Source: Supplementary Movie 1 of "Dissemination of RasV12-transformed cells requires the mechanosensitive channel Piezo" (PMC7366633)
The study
The authors switch on the oncogene RasV12 in intestinal stem cells and enteroblasts of the adult Drosophila midgut, and examine how these cells behave in the intact tissue, including whether and how they leave it.

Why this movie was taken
It is a close view of one representative RasV12 cell, cropped from a wider recording (Supplementary Movie 3). Midguts of adult females were dissected and kept alive ex vivo in imaging medium, after RasV12 had been induced for 2 days at 29 °C with the conditional driver esg-ts. GFP (green) marks the cells in which the driver is active, so the green cells are those expressing RasV12; surrounding tissue, including the muscle around the gut, is not labelled. Single panel. Each frame is a z-projection of a 25 µm stack, so depth is flattened. The recording covers 4 h; the time between frames is not stated and no clock is visible in the frames supplied. Scale bar 10 µm (white). Faint lettering over the first frame is a fading title card, not specimen.

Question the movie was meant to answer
What do the shape and surface of a RasV12 cell do over several hours in the midgut, and does anything change in the space around it?

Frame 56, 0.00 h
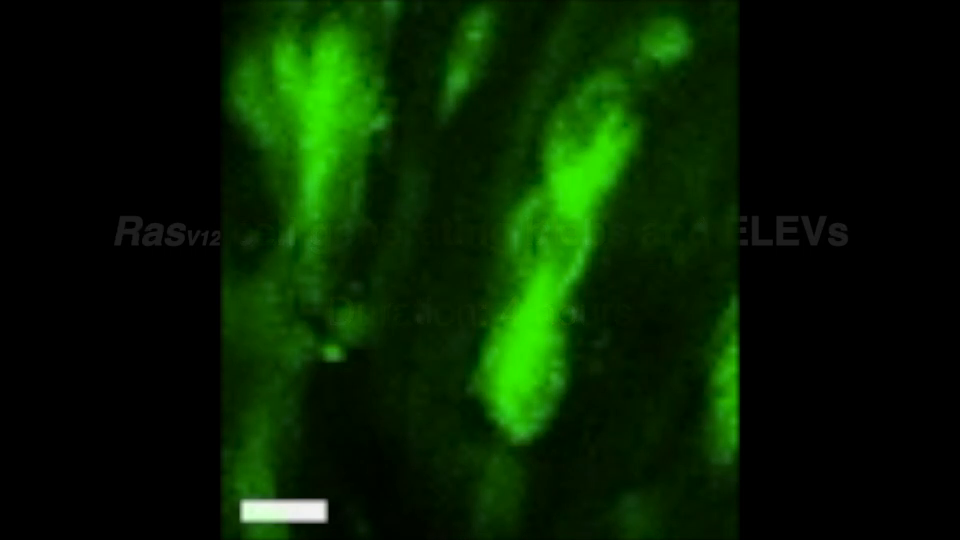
In the adult fly midgut, intestinal stem cells lie basally beneath the absorptive enterocytes, against a basement membrane with visceral muscle outside it. They divide to renew themselves and to produce enteroblasts, which normally differentiate in place; in undamaged guts the stem cells barely move or change shape (PMC8660829). Here esg-ts has driven RasV12, a Ras locked in its active state, in both cell types for two days. Sustained Ras signalling can alter growth, adhesion and actomyosin contractility, so the experiment asks whether these cells deform, move or shed material into their surroundings.

The RasV12-expressing cell is already strongly elongated: the GFP-positive body spans about 44 µm. Elongation alone does not mark transformation, because many labelled cells in the paper's control recording without RasV12 are also spindle-shaped and aligned with one another, typically about 19 µm long, with the longest near 40 µm (some may be merged neighbours). GFP fills two swollen lobes, joined by a dimmer region with thin, brighter margins. That region could be a thinner part of one cell, a rounded protrusion or large internal compartment, or the overlap of two cells, since depth is flattened. The lower lobe has a slightly uneven edge, but one frame cannot show whether its surface is active. A small rounded GFP body lies near the upper end, of unknown origin. Other elongated GFP-positive cells lie nearby, while the space beside the lower lobe is almost free of GFP, a useful baseline for detecting released material.

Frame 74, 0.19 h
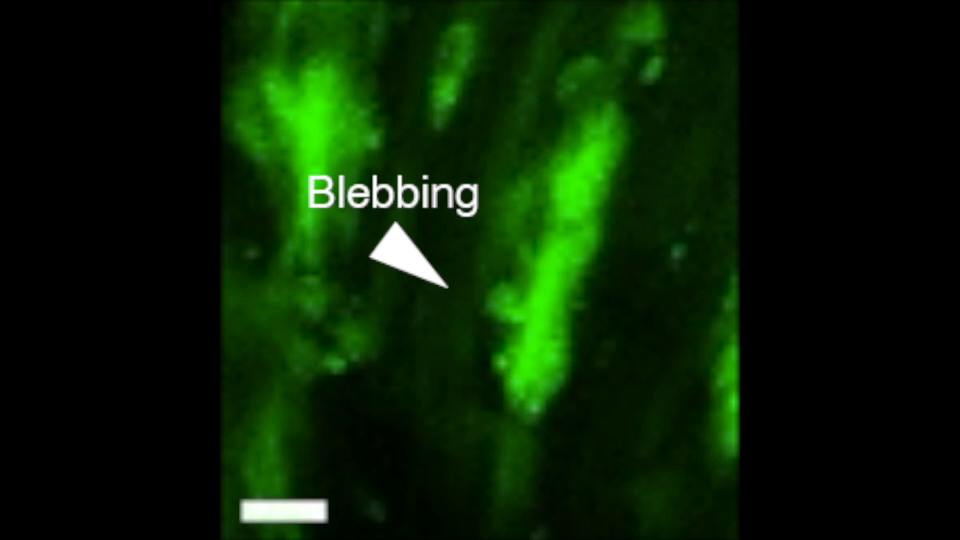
The RasV12 cell is now reshaping itself and blebbing. Within about 11 minutes its two lobes become one continuous GFP-filled rod, the lower end narrows, and the main body shortens from about 44 to 39 µm. The dim region between the lobes is replaced by bright cytoplasm, leaving a fading GFP-poor patch alongside; one cell with a side protrusion would look like this. The surrounding gut is also moving, however: in the wider recording it slides more than 10 µm over this interval while the close view follows the cell, so a change in tilt could account for part of the shortening and for the shifting patch. At the upper end, a dim sphere about 6–7 µm wide becomes distinct early, then fades.

Small knobs first roughen the lower flank, then one swells to about 4 µm in the last few minutes, still joined to the body. A tilt would not produce this local outgrowth. In other cells, such blebs form when actomyosin pressure pushes cytoplasm into membrane that has come loose from its cortex. Ras-driven contractility probably does this here, though neither actin nor myosin is labelled. The body stays intact and GFP-rich, but early apoptotic blebbing is not excluded. A few faint specks appear nearby, yet this cell is not seen shedding them.

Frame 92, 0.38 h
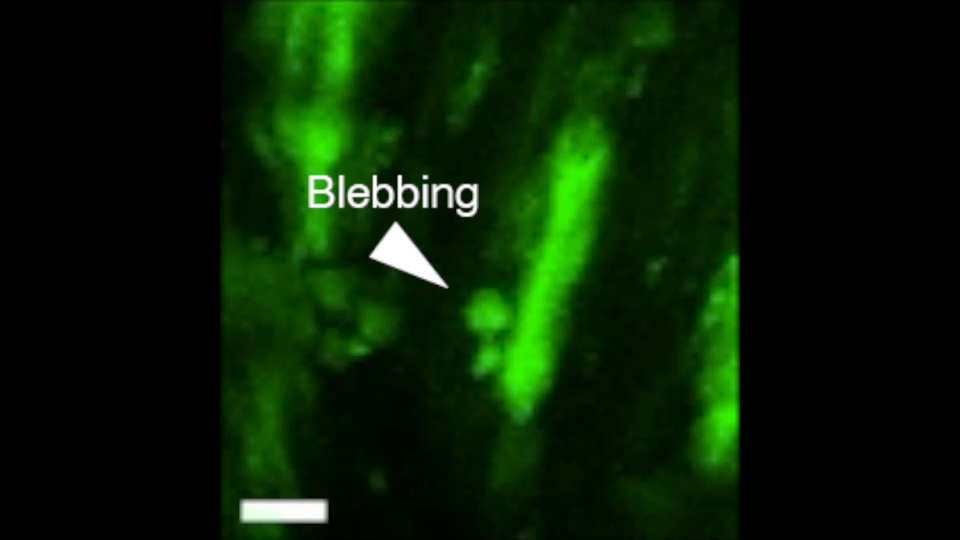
The RasV12 cell keeps its bleb inflated at every recorded time point. Over about 11 minutes the flank knob rounds up to roughly 5 µm and stands farther from the body, while smaller blebs persist just below it. Classical blebs in cultured cells expand for 10–30 s and retract over 1–2 min (PMC4632591). Volumes here are about three minutes apart, so a quick retraction and re-inflation between them would go unseen; but this knob enlarges steadily at one site, which fits a single persistent bleb better. Its persistence suggests that recoil is weak or that pressure keeps feeding cytoplasm in. GFP fills the bleb, but its junction with the body is now narrow and dim, so it could be on a thin neck or already pinching off; the flattened depth hides which.

The main body becomes slimmer and smoother yet remains GFP-rich, with no sign of wholesale fragmentation. Nearby, dim GFP-positive globules become more distinct beside another cell, possibly blebs or debris. That neighbour and a smaller elongated cell change abruptly together near 0.33 h, more consistent with tissue or focal movement than separate cell responses. In the wider recording the whole gut segment is still sliding, so part of the body's slimming could have the same cause.

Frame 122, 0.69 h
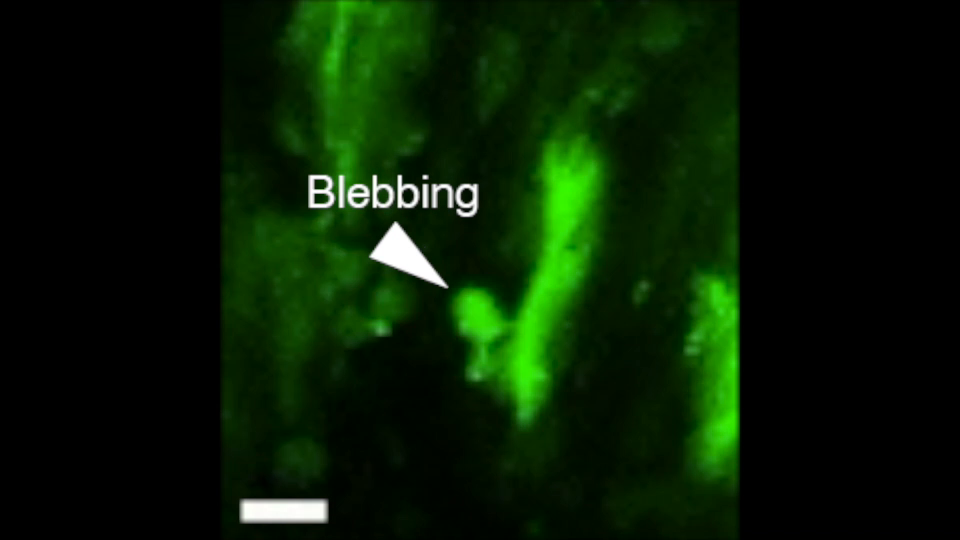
The RasV12 cell maintains its large bleb for another 18 minutes and enlarges it modestly, from about 5 to 6 µm. The bleb becomes pear-shaped and its tip moves slightly farther from the body, while a narrow GFP-positive bridge to the flank appears at 0.59 h. This makes a thin neck more likely than completed pinching off, although flattened depth could mimic the connection. Such a long-lived bleb has probably either failed to rebuild a contractile cortex or is held open by continued pressure. The smaller blebs below narrow into a stalk-like strand ending in a bright speck, so they are being remodelled rather than reabsorbed.

The body bends gently, its lower half thins and its upper end retreats a couple of micrometres, yet it stays GFP-rich. Cytoplasm may be shifting within it, but volume cannot be measured here. The upper neighbour's GFP dims and then, also at 0.59 h, turns within one recorded volume from a compact strand to a broad, dim sheet. So sudden a change in a neighbour, while the gut segment is still moving, points to tilt or movement in depth rather than spreading, and the same shift may have brought the RasV12 cell's bridge into view. A faint sphere appears far from this cell, its source unknown.

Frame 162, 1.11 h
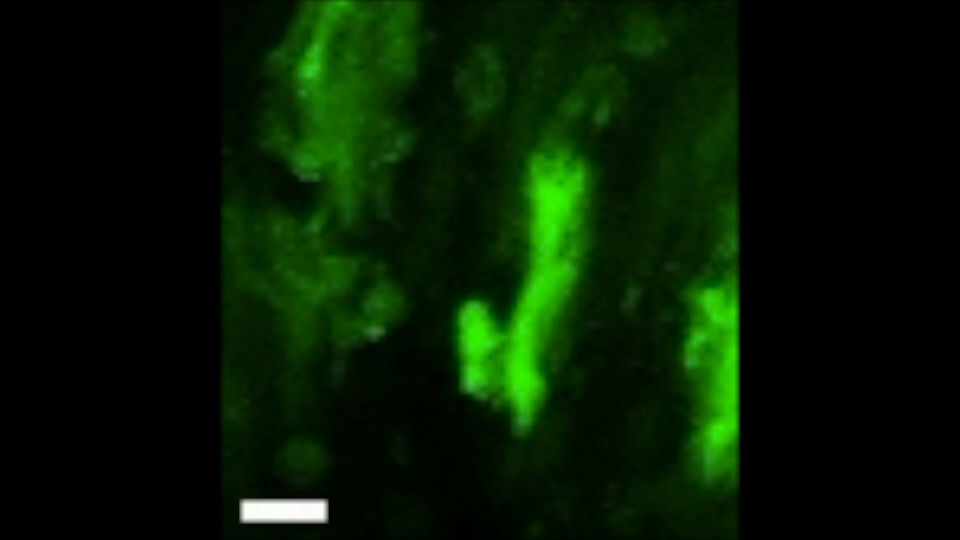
The RasV12 cell now merges its blebs into one lasting side lobe. The thin strand below the large bleb fills with GFP by about 0.8 h, and the round head then slims, most clearly in the last few minutes. Head and stalk become a nearly continuous lobe about 11 µm long and 4 µm wide, lying alongside the body. Cytoplasm has probably flowed from head to stalk as the constriction between them relaxed, although rotation in depth could add to the change. This supports the earlier reading of remodelling rather than reabsorption.

A narrow GFP-positive bridge still reaches the flank, so release is not shown. A protrusion lasting this long behaves less like a classical cycling bleb and may have gained its own cortex, which is unlabelled here. The body keeps its length and strong GFP, which argues against advanced apoptotic fragmentation. Its slight late displacement is shared by the neighbour at its right, suggesting tissue movement rather than migration. The upper neighbour's lower margin becomes ragged and beaded, possibly blebbing too.

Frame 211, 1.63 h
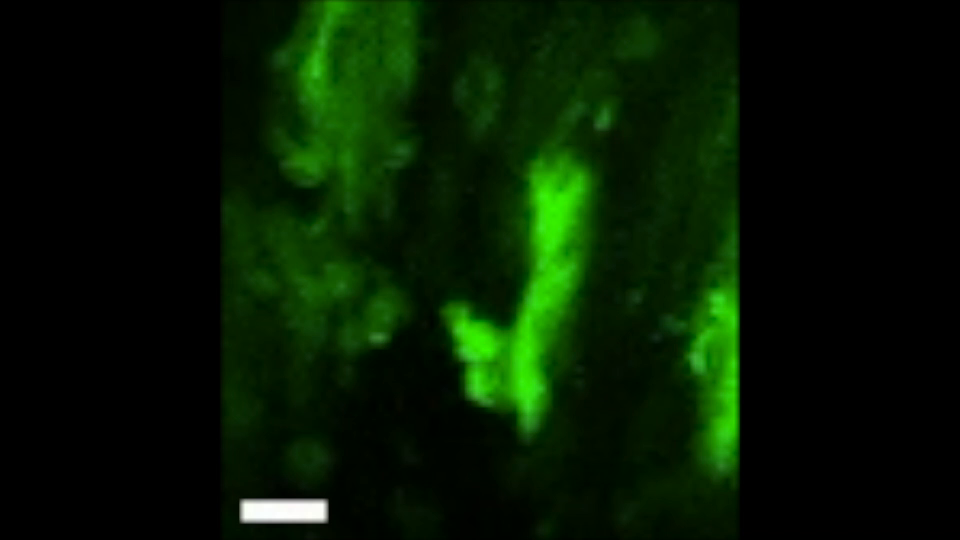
The RasV12 cell's side lobe is mechanically active throughout this half hour. It swells again at 1.17–1.22 h, adding roughly a fifth to its projected area, slims by 1.27 h, then by 1.38 h lengthens from about 11 to 15 µm and becomes notched. At the next recorded volume, about three minutes later, it has shortened and its far end has rounded into a head. At 1.48 h the head swings out sideways from the body with a dim bleb at its end; it rounds up once more at 1.53 h, and from 1.59 to 1.63 h draws out into a pointed tip angled away from the body. Such quick extension and recoil suggests that the lobe has a contractile cortex, with local squeezing moving cytoplasm between its segments, though a tilt in depth could contribute. The renewed constriction shows that the merger into a single lobe at 1.11 h was temporary.

The segments remain GFP-rich and linked to each other and the flank, so no release is seen. The main body barely changes over this half hour, so the activity is localised and there is still no sign of whole-cell collapse. The upper neighbour's ragged margin gathers into a rounded knob about 5 µm wide, which strengthens the case that it is blebbing too; the cell below it looks increasingly globular.

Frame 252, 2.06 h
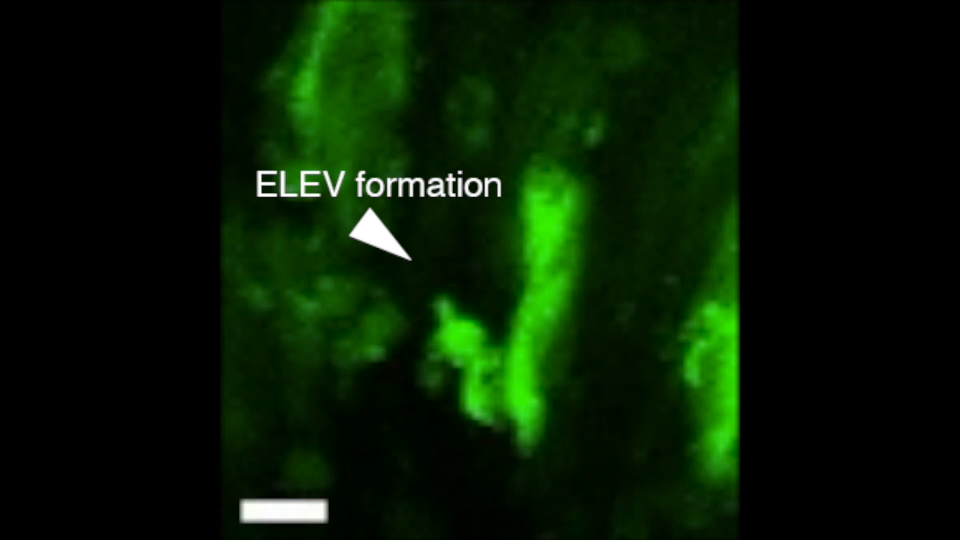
The RasV12 cell has turned the end of its side lobe into a site of repeated blebbing. By 1.70 h the pointed tip has swollen into a dim sphere about 4 µm across with a brighter rim. Four minutes later that sphere is gone from the tip, the bright head has rounded up, and a similar dim bleb sits between it and the body. Further dim swellings appear at the end at 1.91 and 1.98 h as the lobe swings outward. At 2.06 h a slim tip projects from the head and a faint globule lies on its outer side.

The rapid turnover supports local contraction squeezing cytoplasm between compartments. The swellings' low GFP probably means they hold little cytoplasm, either thin in depth or diluted by fluid entry.

The authors label this "ELEV formation", presumably a large extracellular vesicle. The globule may be budding off, but it still touches the lobe, so these frames do not establish separation. The main body stays intact and GFP-rich; its small late shift is shared with neighbours, so it reflects tissue movement.

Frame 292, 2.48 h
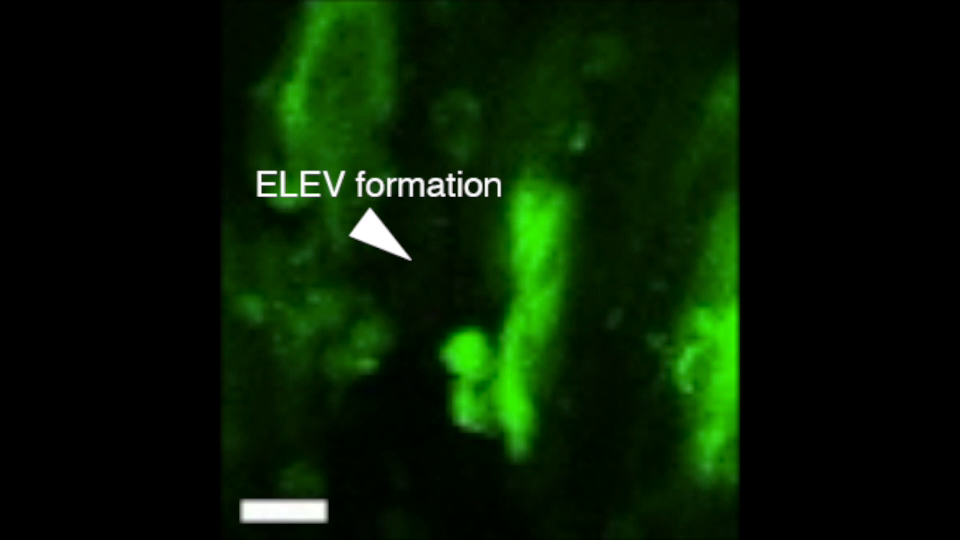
The RasV12 cell now appears to shed a small vesicle from its side lobe, the strongest evidence of release so far. The slim tip seen at 2.06 h gives way to a dim bleb on the rounded head, which swells to about 3.5 µm by 2.19 h. By 2.27 h a clear gap separates it from the head, whose pointed remnant faces it, and at 2.34 h faint material between them could still be a thin tether. By 2.40 h the globule is gone and the lobe has shortened against the body.

Probably the neck narrowed until it broke, and the lobe recoiled. The globule may then have drifted out of view or burst; full retraction into the lobe cannot be excluded. The earlier faint globule beside the lobe disappeared by 2.13 h, its fate unknown.

The GFP-rich head itself stays attached and rounds up again above a narrow waist by 2.48 h, so the larger segment is not released. The main body remains intact, making this localised shedding rather than wholesale fragmentation.

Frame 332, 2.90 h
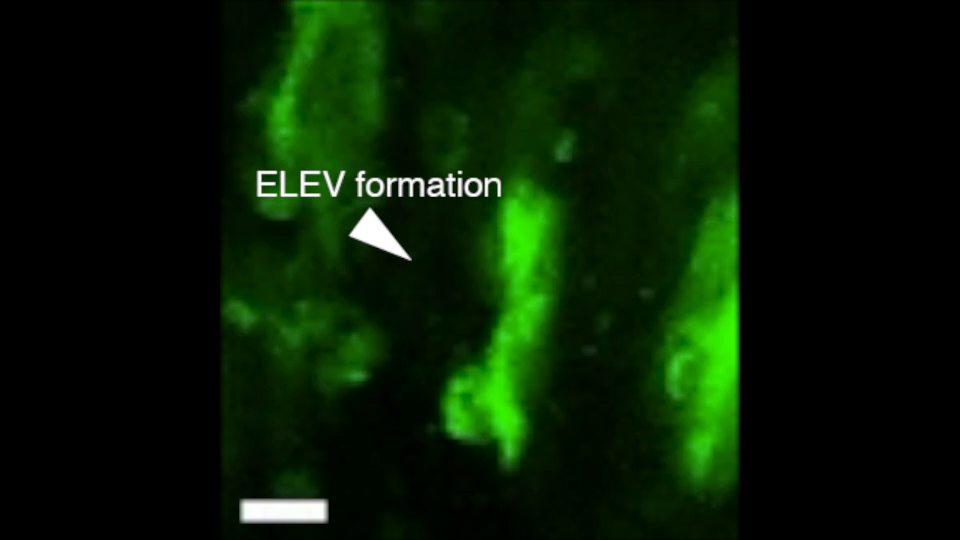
The RasV12 cell loses the GFP-rich head of its side lobe from view, more probably by drawing it back against the main body than by shedding it. The head is about 5.5 µm wide until 2.55 h, then sinks, and by 2.69 h head and lower segment form one compact lobe. One recorded volume later a smaller head, about 4 µm, has rounded up again, so disappearance here does not mean release. A dim globule beyond the head at that time may be a small shed vesicle.

At 2.79–2.82 h the head is a wedge based against the body's flank, now separated from the segment below, with a thin tip pointing outward toward a faint speck. By 2.85 h it is gone, and a low bulge remains on the flank where it stood. The lobe's projected area has fallen by about two fifths since 2.64 h. The bulge fits cytoplasm flowing back into the body, or a head sliding over it, which a flattened view would hide; the speck could be a small vesicle pulled free. No large free vesicle is seen.

The remaining segment becomes a ring about 6 by 8 µm with a GFP-poor centre, perhaps a vacuole, fluid-filled compartment or curled lobe. The main body stays intact, and its final shift is shared with its neighbours.

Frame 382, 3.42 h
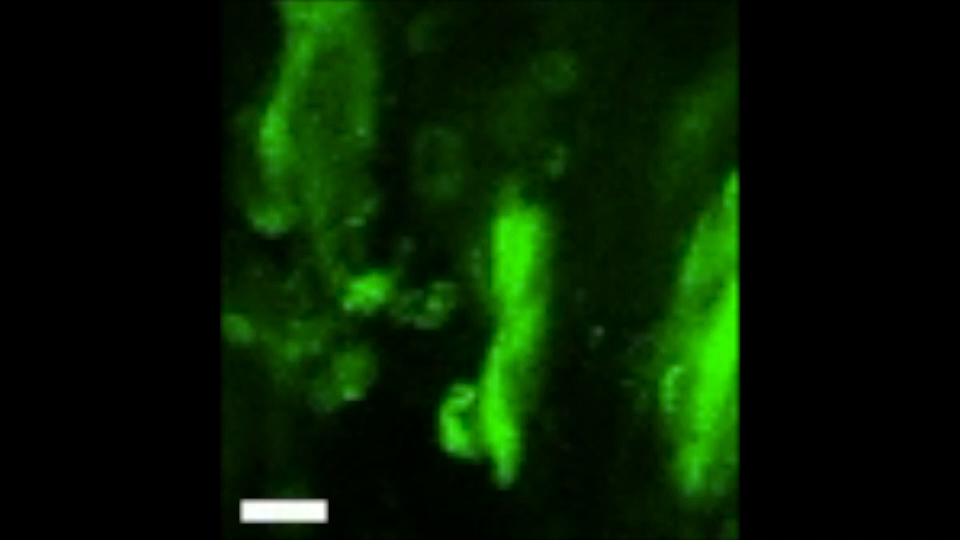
The RasV12 cell now clearly releases a GFP-rich fragment, the best-supported shedding event so far. Its side lobe fills briefly at 2.98 h while faint globules appear around it. At 3.06 h a separate dim globule nearly 4 µm wide lies beside the body well above the lobe; it is gone one recorded volume later, its source and fate unknown. At 3.16 h a bright head projects from the top of the lobe with faint strands reaching outward. By 3.24 h it has rounded up just clear of the lobe, and by 3.27 h a dark gap separates them. The fragment then moves about 7 µm between each of the next volumes, and by 3.42 h it lies roughly 19 µm from the lobe, far more than the shared tissue shift.

A neck probably narrowed until it broke, perhaps by actomyosin squeezing. The ring does not shrink as the head appears, so the head's cytoplasm probably came out of the main body; a fragment already detached but hidden against the body since 2.82 h would look similar, so the moment of scission is less certain than the separation. Fluid flow, tissue movement or the fragment's own activity could then carry it. About 5 µm wide, it elongates and bears dim blebs, which could mean a working cortex. A paler cluster trails it, and it ends beside the upper neighbour, though contact is uncertain in flattened depth.

The ring-shaped remnant and GFP-rich main body persist, so the parent cell survives this loss intact.

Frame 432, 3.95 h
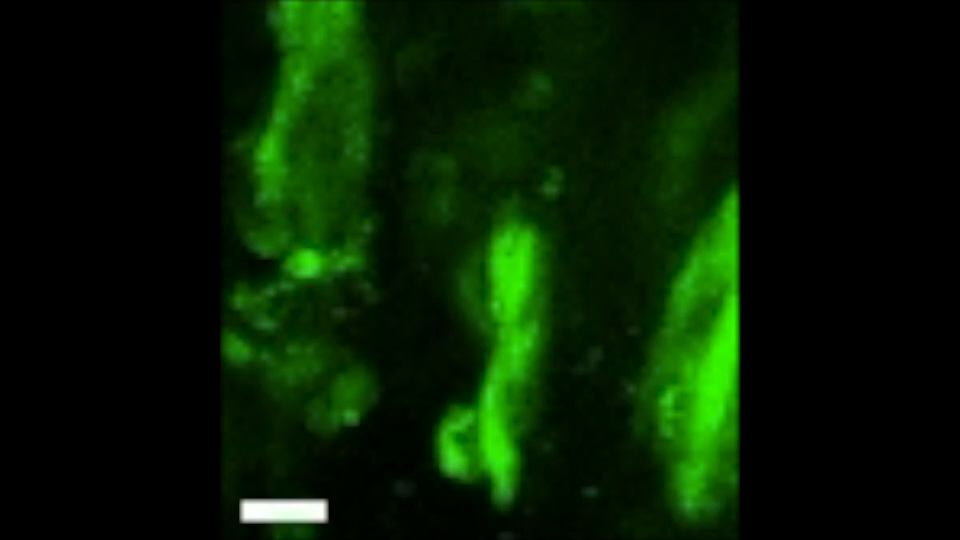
The fragment released by the RasV12 cell keeps changing shape and travels farther away in fits and starts, while its parent goes quiet. It first slips back toward the parent at 3.48 h, then moves off by a few micrometres between volumes, reaching about 29 µm from the parent's lobe by 3.69 h and hovering there. These reversals look less like steady crawling than like jostling by fluid or tissue, with the fragment's own contractions a further possibility.

The fragment is round at 3.51 h, then at 3.60 h becomes a scatter of dim pieces around a weaker bright core. By 3.63 h, the next recorded volume, a compact GFP-rich body is back with a beaded extension. It may have broken up and partly regathered, or been smeared as it moved during the z-stack; the persisting core makes it likely to be the same fragment. It then becomes single, two-lobed and single again, trailing beaded strands, which suggests contractile activity, though fluid flow could also deform it.

By 3.95 h it lies about 28 µm from the parent's lobe, along the upper neighbour's ragged margin. Adhesion or uptake there is possible, but contact is unproven, and some beads may be the neighbour's own.

The parent's ring-shaped lobe hardly changes in projected area over this half hour, and its body stays GFP-rich, so losing the fragment was not followed by collapse or renewed blebbing there. A broad, dim bulge becomes clearer on its upper flank, perhaps a new bleb. Sparse faint specks of unknown source appear nearby.

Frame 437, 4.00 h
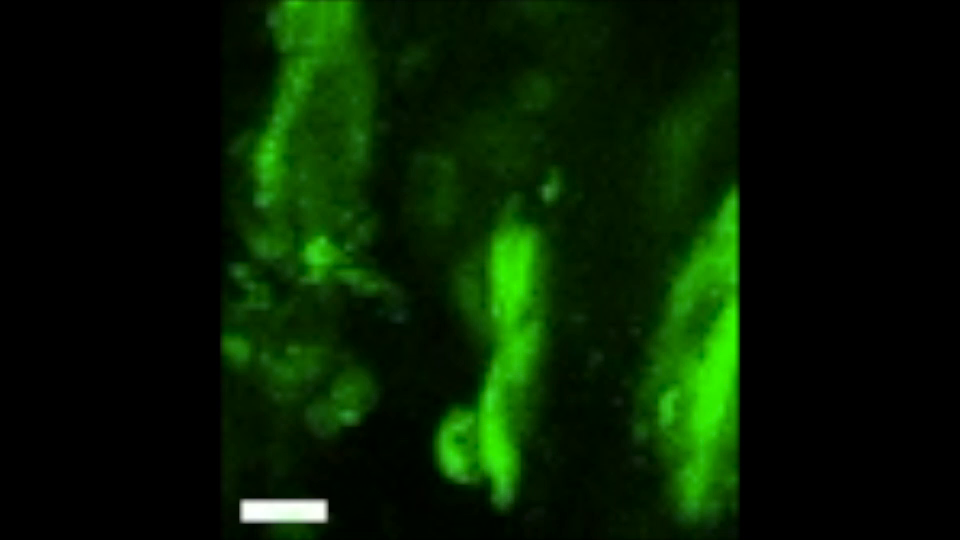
The released RasV12 fragment is still changing shape as the recording ends. In a single recorded step it shifts about 1.5 µm along the upper neighbour's ragged margin, and a beaded strand reaches a little over 10 µm from it, back toward the parent's side. The beaded material on its other side now looks disconnected. A retained contractile cortex could drive this remodelling, but fluid drag on a soft fragment, or blebs from the neighbour lying across it, would look similar. The fragment keeps its GFP, so its membrane has probably not ruptured, and uptake by the neighbour remains unproven.

The parent's side lobe is essentially unchanged in this step: it arches around a GFP-poor centre, and its bright part is a C that opens toward the body. That shape fits a lobe curled back on the flank rather better than a closed vacuole, though flattened depth leaves both possible. Its main body stays elongated and GFP-rich. Over four hours, then, this cell has blebbed repeatedly from one flank and very probably shed at least one large cytoplasmic fragment, without itself breaking up or leaving its place among its neighbours.

